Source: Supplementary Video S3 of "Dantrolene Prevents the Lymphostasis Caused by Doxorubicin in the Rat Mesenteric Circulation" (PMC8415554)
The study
The authors test how the chemotherapy drug doxorubicin and the ryanodine receptor (RYR1) antagonist dantrolene, alone or together, act on collecting lymph vessels of the rat mesentery, both isolated and in living anaesthetised animals.

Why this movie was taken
It is the dantrolene condition without doxorubicin. A loop of mesentery from an anaesthetised 5 to 7-week-old female Sprague-Dawley rat was exposed in a heated (37°C) chamber and superfused with saline solution containing 10 µmol/L dantrolene. Whether the clip was taken before or after the control intravenous saline infusion is not stated. Single-panel, greyscale, high-speed microscopy with no fluorescent marker; one lymph vessel is in view, and individual cells carried in the lymph serve as natural flow tracers. Capture was at 300 frames per second; playback speed, scale and which side is proximal are not given.

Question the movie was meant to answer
How do cells in the lymph move, in speed and direction over time, in a vessel exposed to dantrolene alone?

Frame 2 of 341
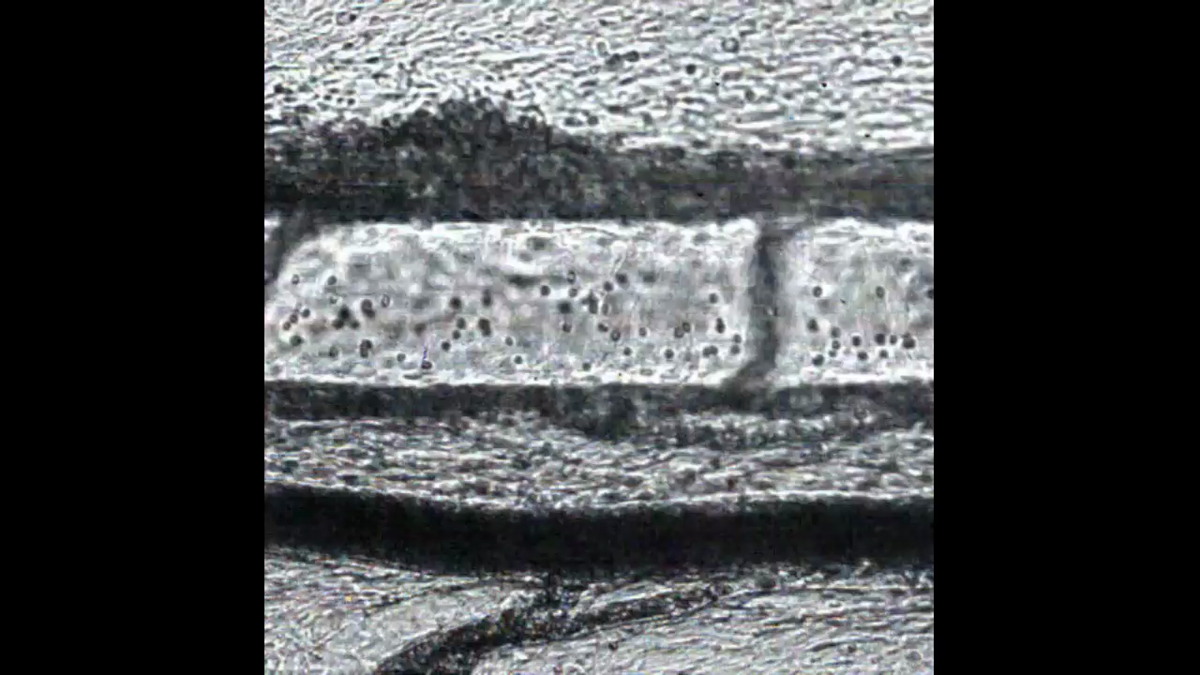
This is a collecting lymphatic vessel of the rat mesentery, a muscular tube that carries lymph and immune cells away from the gut. In such vessels, lymphatic muscle depolarises, calcium enters and the wall contracts phasically. One-way valves turn that squeeze into net forward flow, usually with brief slowing or backflow in each cycle. Ryanodine receptors can release stored calcium inside the muscle. Doxorubicin keeps that calcium raised and stops rhythmic contraction (PMC8930849), so this dantrolene-only condition asks whether blocking RYR1 itself disturbs pumping or flow.

At this moment the segment is open, though one frame cannot place it in the contraction cycle. Several dozen separate round cells, probably mostly lymphocytes, are suspended in clear lymph. They keep to an off-centre part of the bright band, leaving a strip beside one dark neighbour with no cells, so that strip may be wall or tissue and the lumen narrower than the band. A dark strand crosses the lumen, with part of another at the far end; these could be small blood vessels crossing over it or valve structures, and cell movement past them may help decide. The dark bands on either side are probably blood vessels, one with fatty tissue beside it. Flow direction is not yet known.

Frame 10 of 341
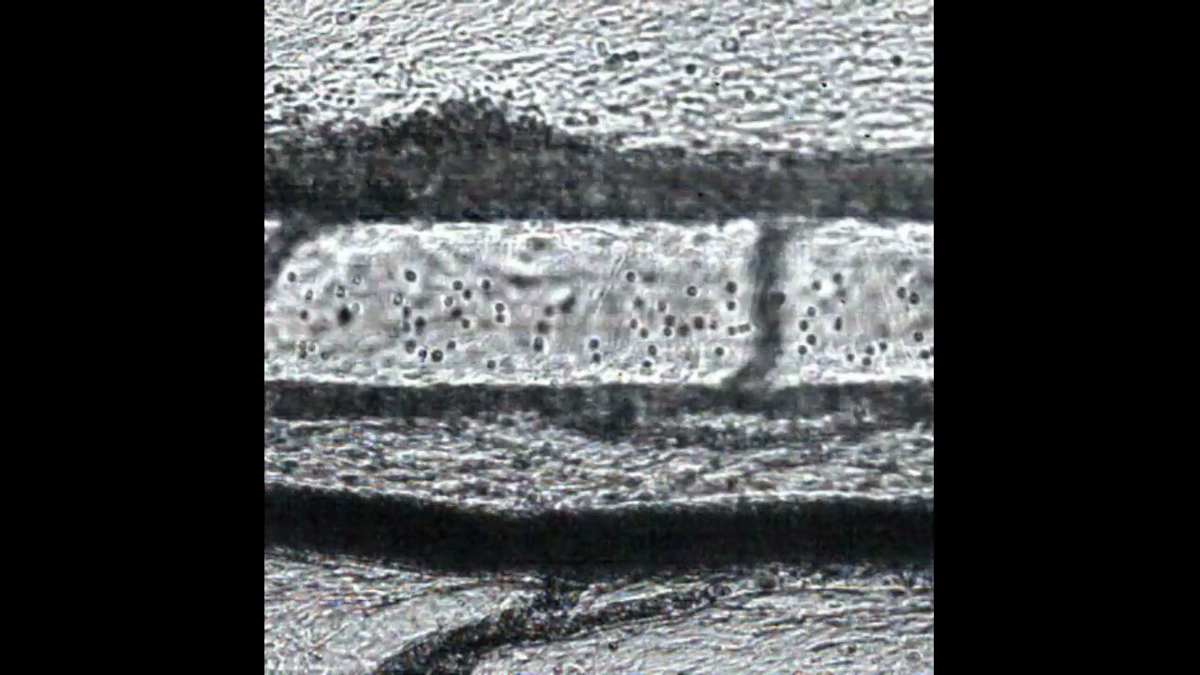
Lymph is carrying its cells along the vessel toward and past the dark strand, giving a first direction for this movie, though not yet whether that is downstream. A dark clump, probably a few cells stuck together, rides near mid-lumen and travels about two to three times as far as a cell nearer the wall, as expected of laminar flow with wall drag.

The advance is uneven in a real way. Mid-lumen cells first move two to six cell diameters per frame, then almost stop, and once slip back by about one diameter before moving on: the clump reaches the strand, drops back upstream of it, then passes. Red cells in the flanking blood vessels keep changing while the lymph cells pause and return, so these are not repeated frames. The driving pressure must therefore have faltered and briefly reversed.

The bright band holding the lumen keeps its width, so this segment is not visibly squeezing, and pressure from elsewhere probably drives the movement. The clump shows against the strand while the strand stays put, favouring a blood vessel crossing the lymphatic over a closed valve.

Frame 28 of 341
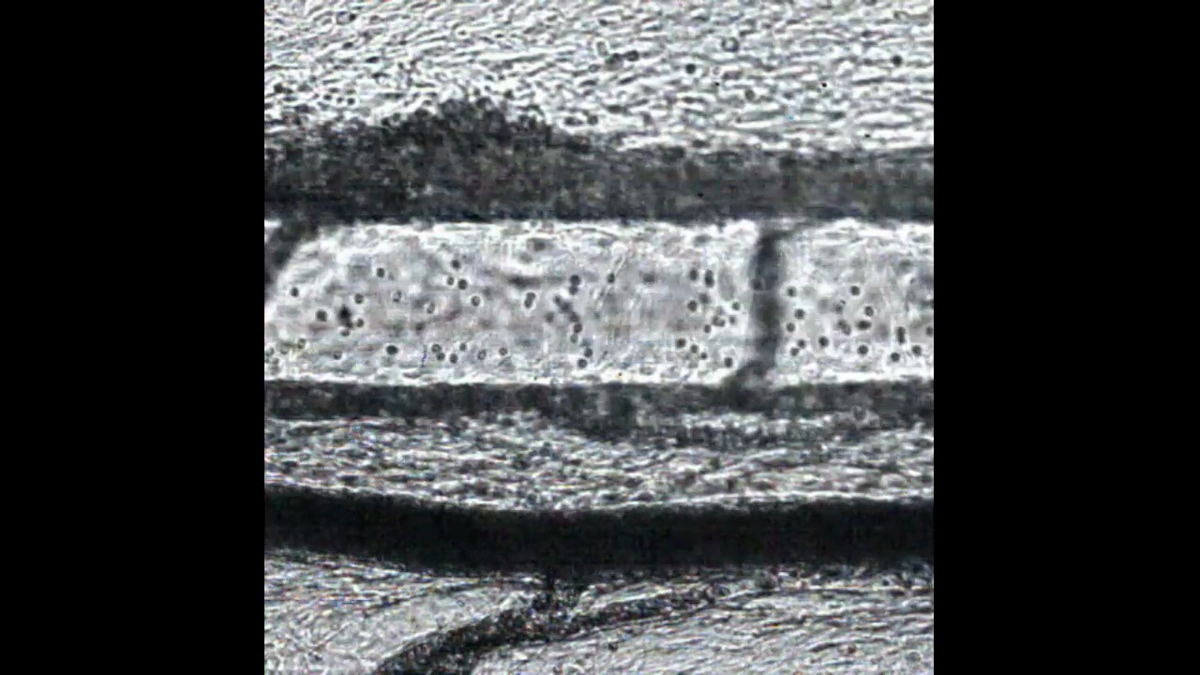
Lymph moves forward, stops, runs backward, hesitates and then surges forward again. Mid-lumen cells advance two to five cell diameters per frame, stand still for a frame, then retreat about seven diameters in two frames, almost to where they were. They hover there for several frames, shifting by a diameter or less each way, and then speed up until they cover roughly ten diameters per frame at the end. Near-wall cells follow the same path over a shorter distance, as laminar drag predicts.

This is true backflow. The lymph cells return nearly to an earlier arrangement, a beaded line of cells included, because slow viscous flow is reversible, yet red cells in the neighbouring vessels are in a new pattern each time. Replayed footage would repeat both.

The bright band hardly changes width, so the pressure gradient is probably being reversed from outside this segment. No valve leaflets are in view to show whether one failed to close. Cells pass the stationary strand without piling up, strengthening the crossing-vessel reading. One dark cell or clump upstream of it stays put, so it is probably attached to the wall or lies outside the stream.

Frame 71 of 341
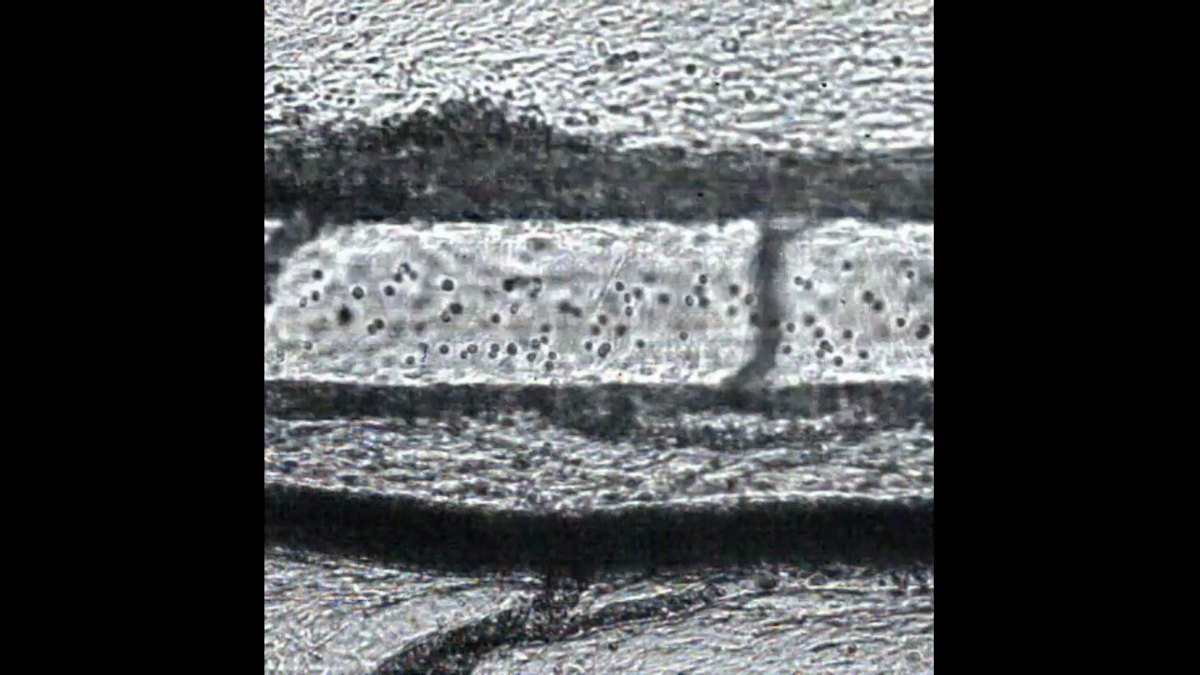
Lymph is now clearly pulsating. The last surge ends in backflow of about nine cell diameters, followed by near standstill. A second surge crests at about nine diameters per frame and falls sharply without reversing. A third reaches ten to twelve, flips within one frame to backflow of roughly nine diameters in all, and recovers smoothly. The crests, including the one just before, lie about 16 frames apart, so the rhythm is regular.

The mesentery around the vessel shifts by a small fraction of a cell in the same rhythm, which suggests that breathing presses on or pulls the lymphatic and its inflow. Respiratory displacement is a known external drive for lymph (PMC7763507), though held to be a small contributor in mesentery. If all frames captured at 300 per second were kept, this rhythm would be about 19 per second, too fast for breath, heart or lymphatic muscle. The stored frames are therefore probably spaced more widely in time.

Mid-lumen cells travel up to four times as far as those near one wall, as laminar flow predicts. The dark clump still does not move. Lymph flows in dantrolene, but without a control its effect cannot be judged.

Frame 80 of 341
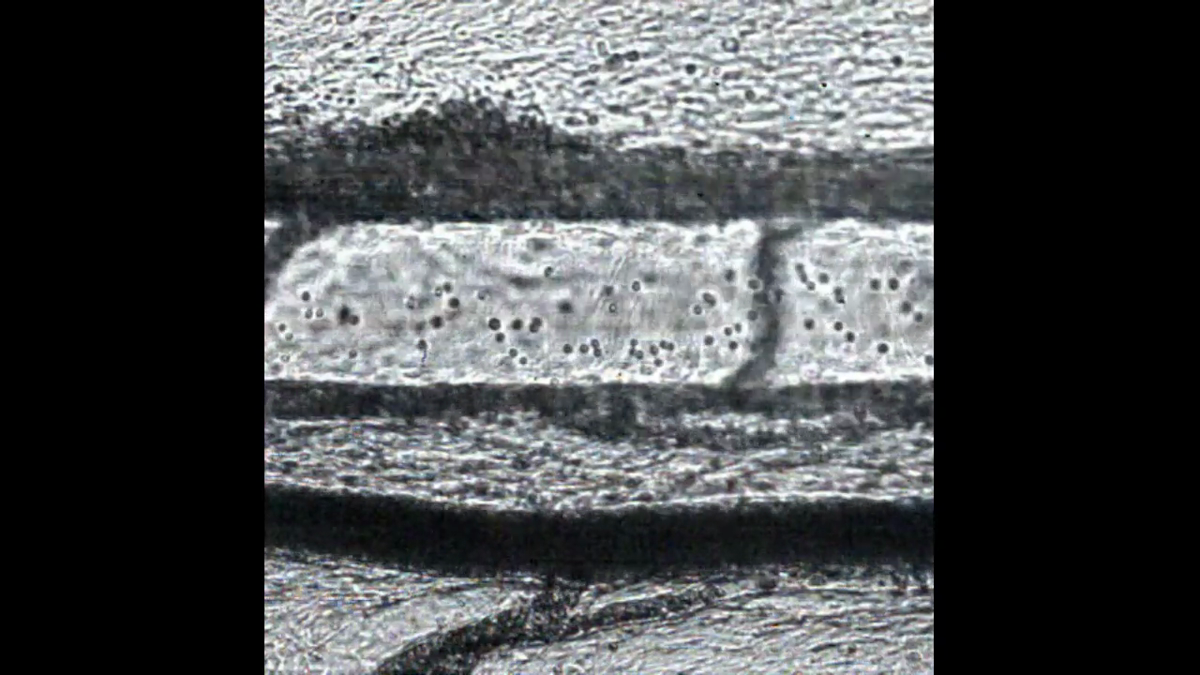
Lymph is in the forward phase of its rhythm. Mid-lumen cells advance throughout, at two to eight cell diameters per frame, with no pause or reversal. The advance crests early in the run, about one beat after the previous surge, and then eases to two or three diameters per frame. Recognisable near-wall cells cover a much shorter distance, consistent with laminar flow.

The bright band keeps its width while the flow rises and falls, so local muscle is not visibly producing this crest. Pressure transmitted from breathing, or from filling and pumping elsewhere, remains the likelier drive. This crest decays without turning into backflow, unlike some before it, so forward pressure was probably higher during this beat.

Some cells remain visible where they pass the strand, favouring a vessel crossing outside the lumen. The dark clump upstream stays put as cells pass. Dantrolene-exposed lymph can thus flow briskly here, but this alone does not show that pumping is normal.

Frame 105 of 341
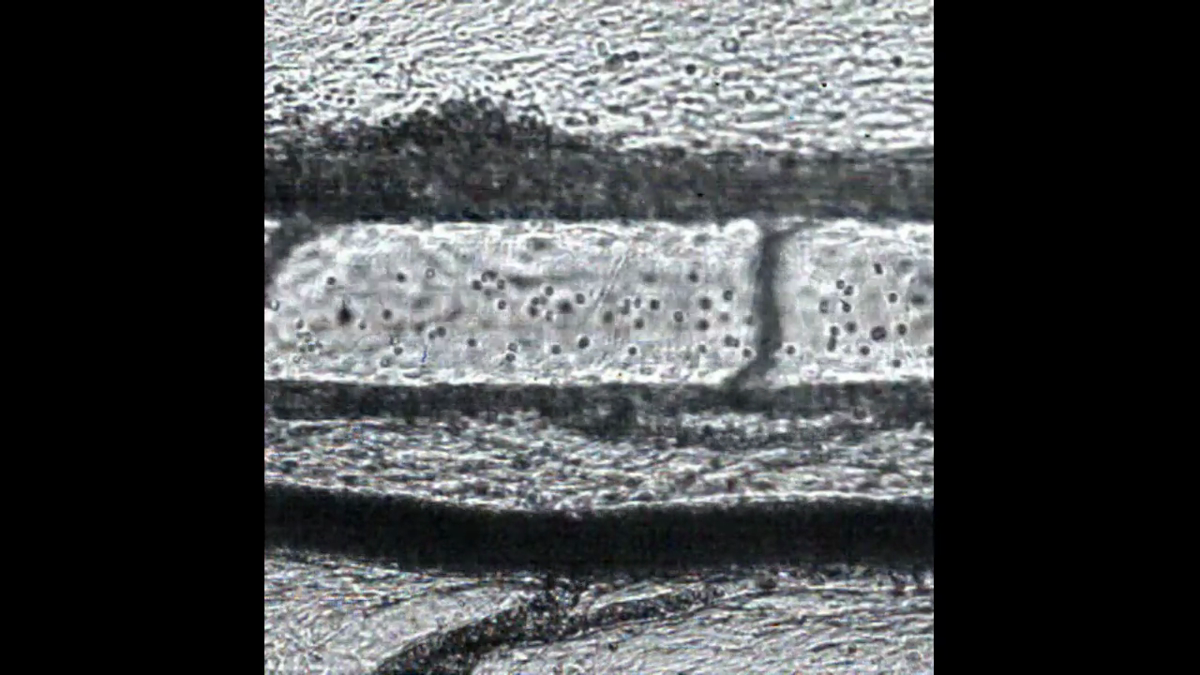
Lymph passes through another full beat: it slows, nearly stops, surges, slows and surges again. Around the standstill mid-lumen cells slip back nearly three cell diameters in one frame, while those near the crowded wall barely shift. They then cover about eight diameters per frame in the surge, fall to half a diameter, pick up to two to five, and probably exceed ten in the last frames.

Lymph never runs steadily for long, but forward steps far outweigh the one backward step. The surges again lie about 15 frames apart, supporting a breathing-linked drive.

Fewer cells now hug the usual wall and more occupy the middle. Probably the stream has delivered a differently distributed batch, since cells are unlikely to cross a laminar stream by themselves.

The bright band, strand and stationary clump are essentially unchanged, so no contraction of this segment is visible across two beats. Whether dantrolene alters the lymphatic contraction cycle itself cannot be read from the breathing-scale pulses.

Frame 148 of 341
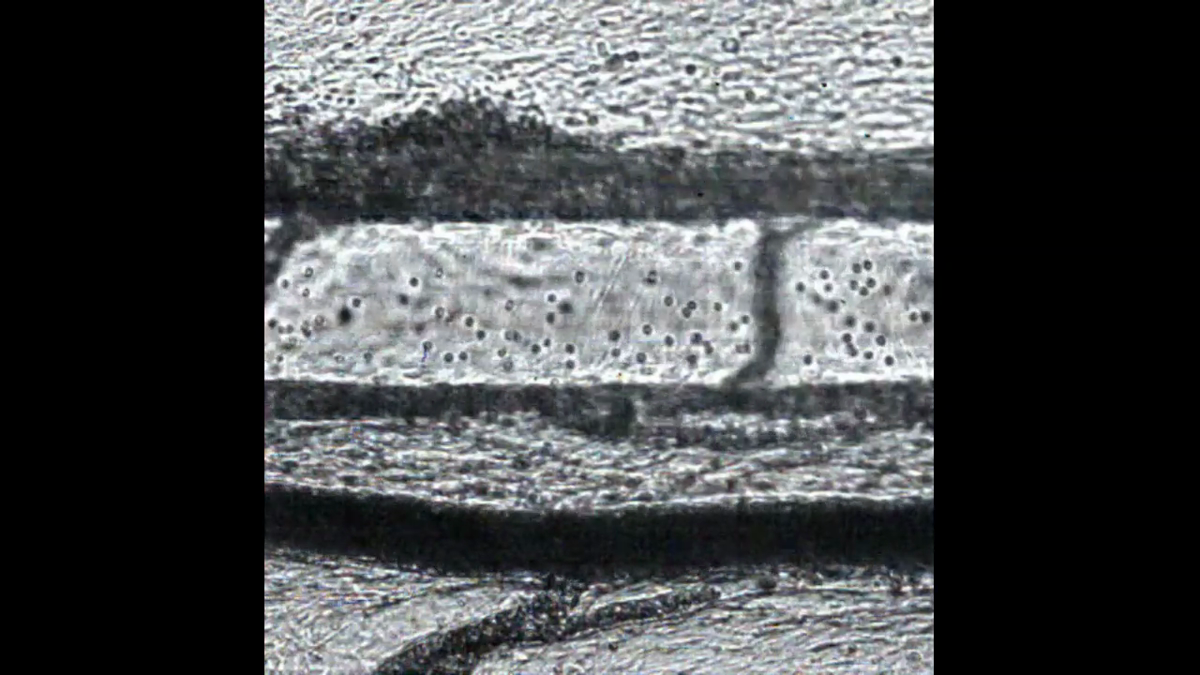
Lymph surges, slows, surges again and then briefly reverses. The first surge is so fast that cells can be matched only tentatively, probably at more than ten cell diameters per frame. Flow falls to between one and six, climbs to about ten, then within one frame flips to a small backflow of about two diameters. It recovers to five or six diameters per frame and fades toward one by the end. The two strong surges stand about 16 frames apart, in step with the shifting mesentery, while the later crest is lower and broader.

Lymph cells crowd back toward the wall they favoured earlier, then also appear in the sparser half. At these speeds the lymph in view is replaced within several frames, so this reflects differently loaded batches, which laminar flow keeps largely in their own lanes. A tributary joining upstream could produce them, though none is visible.

Dark cell outlines sometimes show against the strand and none accumulate there, again favouring a crossing vessel. The fixed clump has not moved. The band keeps its width, so no local phasic contraction is seen.

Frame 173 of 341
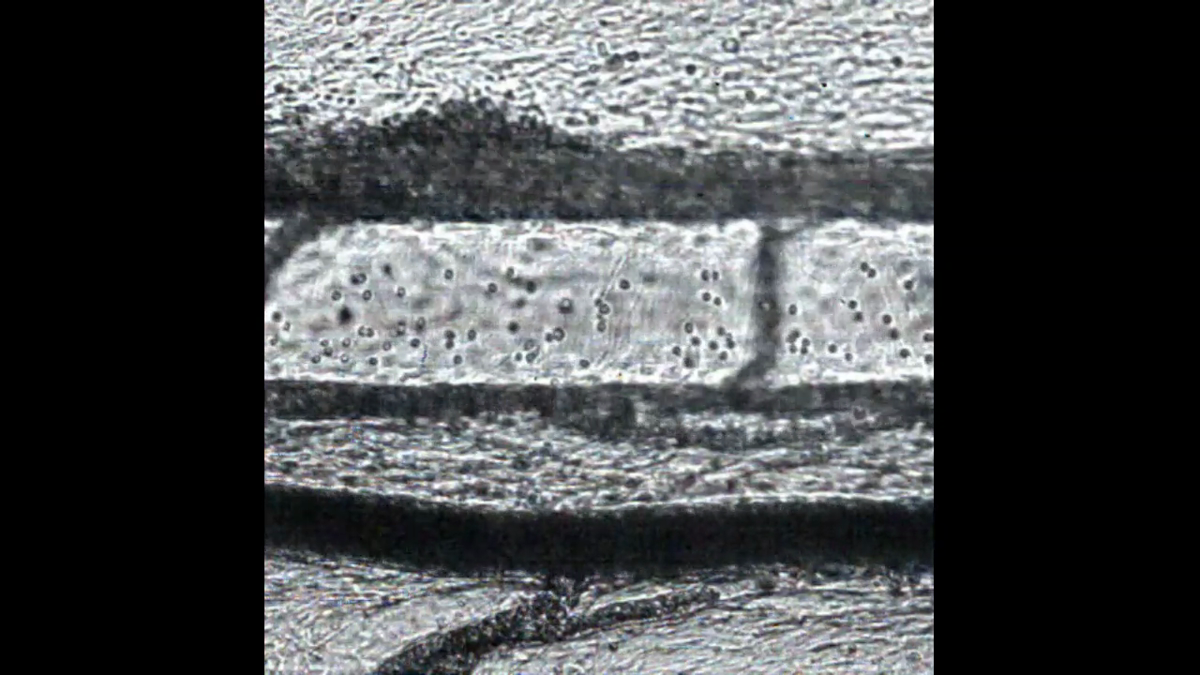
Lymph reverses and then slowly retraces its path. It enters at two to five cell diameters per frame, turns back abruptly, and drifts backward about seven diameters over some ten frames, ever more slowly. After a turning point it moves forward again, until cells beside the strand lie almost where they had been. Mid-lumen cells shift about four times as far as those nearest the crowded wall. A short line of cells bunches up as lymph goes back, as reversible laminar shear would do.

This is true backflow. Red cells in the neighbouring vessels never return to an earlier pattern, which replayed footage would require, and the smooth slowing and turn are what a gently changing pressure gradient produces.

Beneath this slow swing, lymph moves by alternating larger and smaller steps, repeating about every 2.4 frames. The edges of the neighbouring blood vessels shift in that rhythm too, so it is probably the heartbeat. Against an anaesthetised rat's heart rate of 267 per minute (PMC6910690), each frame would last nearly 0.1 second.

No valve is visible, so neither valve failure nor a dantrolene effect can be inferred.

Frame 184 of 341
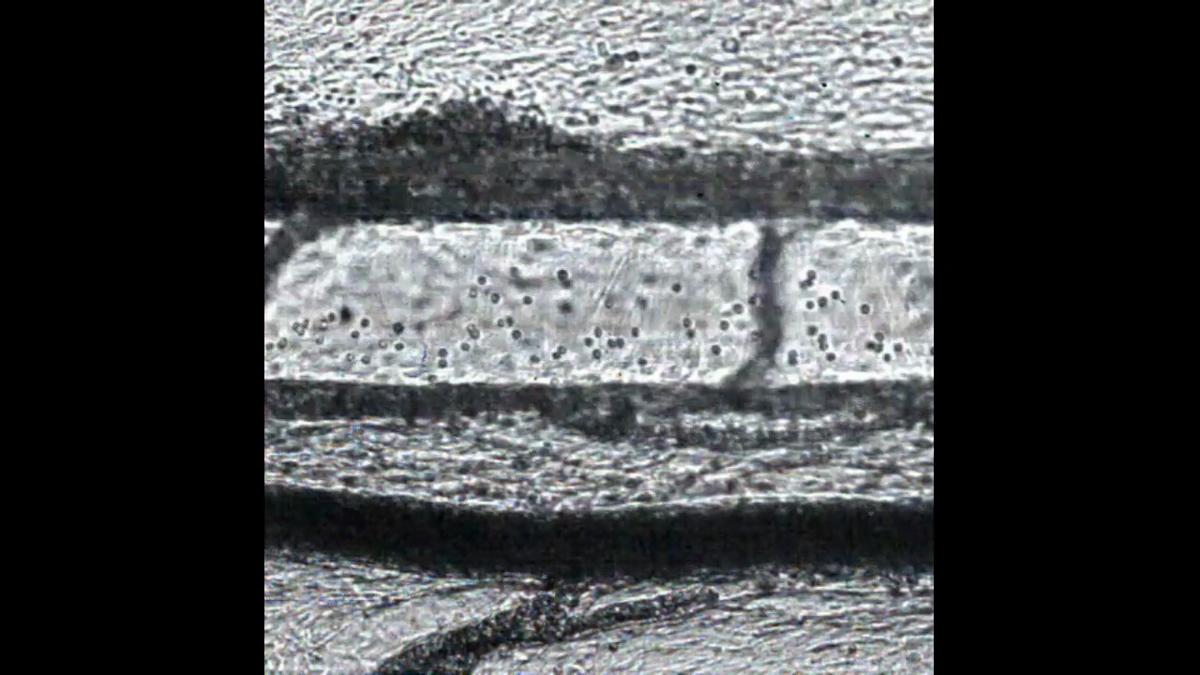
Lymph is poised between backflow and the next forward run. For most of this interval its cells almost stand still, advancing by at most one cell diameter in some frames and not at all in those between, with no reversal. This stepping fits the probable heartbeat pulsation showing through when the slower drive is near zero. A line of cells that had bunched during backflow is drawn out again as faster lanes move ahead.

In the last two frames flow picks up to about two and a half, then four diameters per frame in mid-lumen, and less near the wall. Because the cells speed up progressively, this is a real acceleration. Some cells that look central lag behind neighbours, probably because they lie nearer the vessel's front or back wall.

A cell creeps forward where it overlaps the strand, again favouring a crossing vessel. The bright band has narrowed slightly, by less than a tenth of a cell diameter per frame, far too little to look like a phasic squeeze; tissue shifting in depth could also do it. The dark clump stays fixed. Without a control, none of this separates dantrolene's effect from ordinary pulsatile flow.

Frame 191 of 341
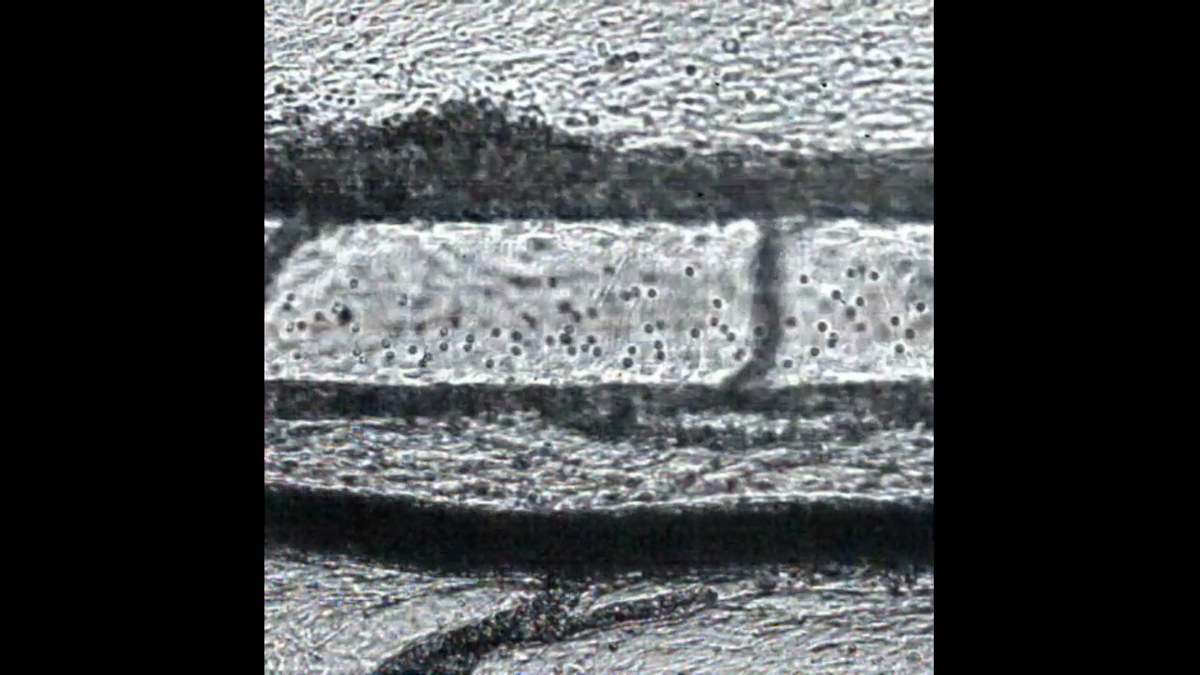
Lymph is in a sustained forward run, with no reversal or complete pause that I can detect. Mid-lumen cells advance roughly two to four cell diameters per frame for most of it, and near-wall cells less. In the last step the arrangement changes too much for secure matching; the best overall fit is a jump of about twenty diameters, which would be a strong surge.

The bright band between the flanking blood vessels is at its narrowest here, though by only about a tenth of a cell diameter in most places. It starts to spring back as the surge begins. A segment filled by pressure from elsewhere would widen as flow rises, whereas one expelling lymph by its own contraction would narrow, so passive filling fits better. Tissue shifting in depth could add to the change.

Some cells look blurred beside sharp neighbours, so the stream probably carries them at several depths. Cells still show against the strand as they pass, and the dark clump upstream stays fixed. Nothing here can be attributed to dantrolene.

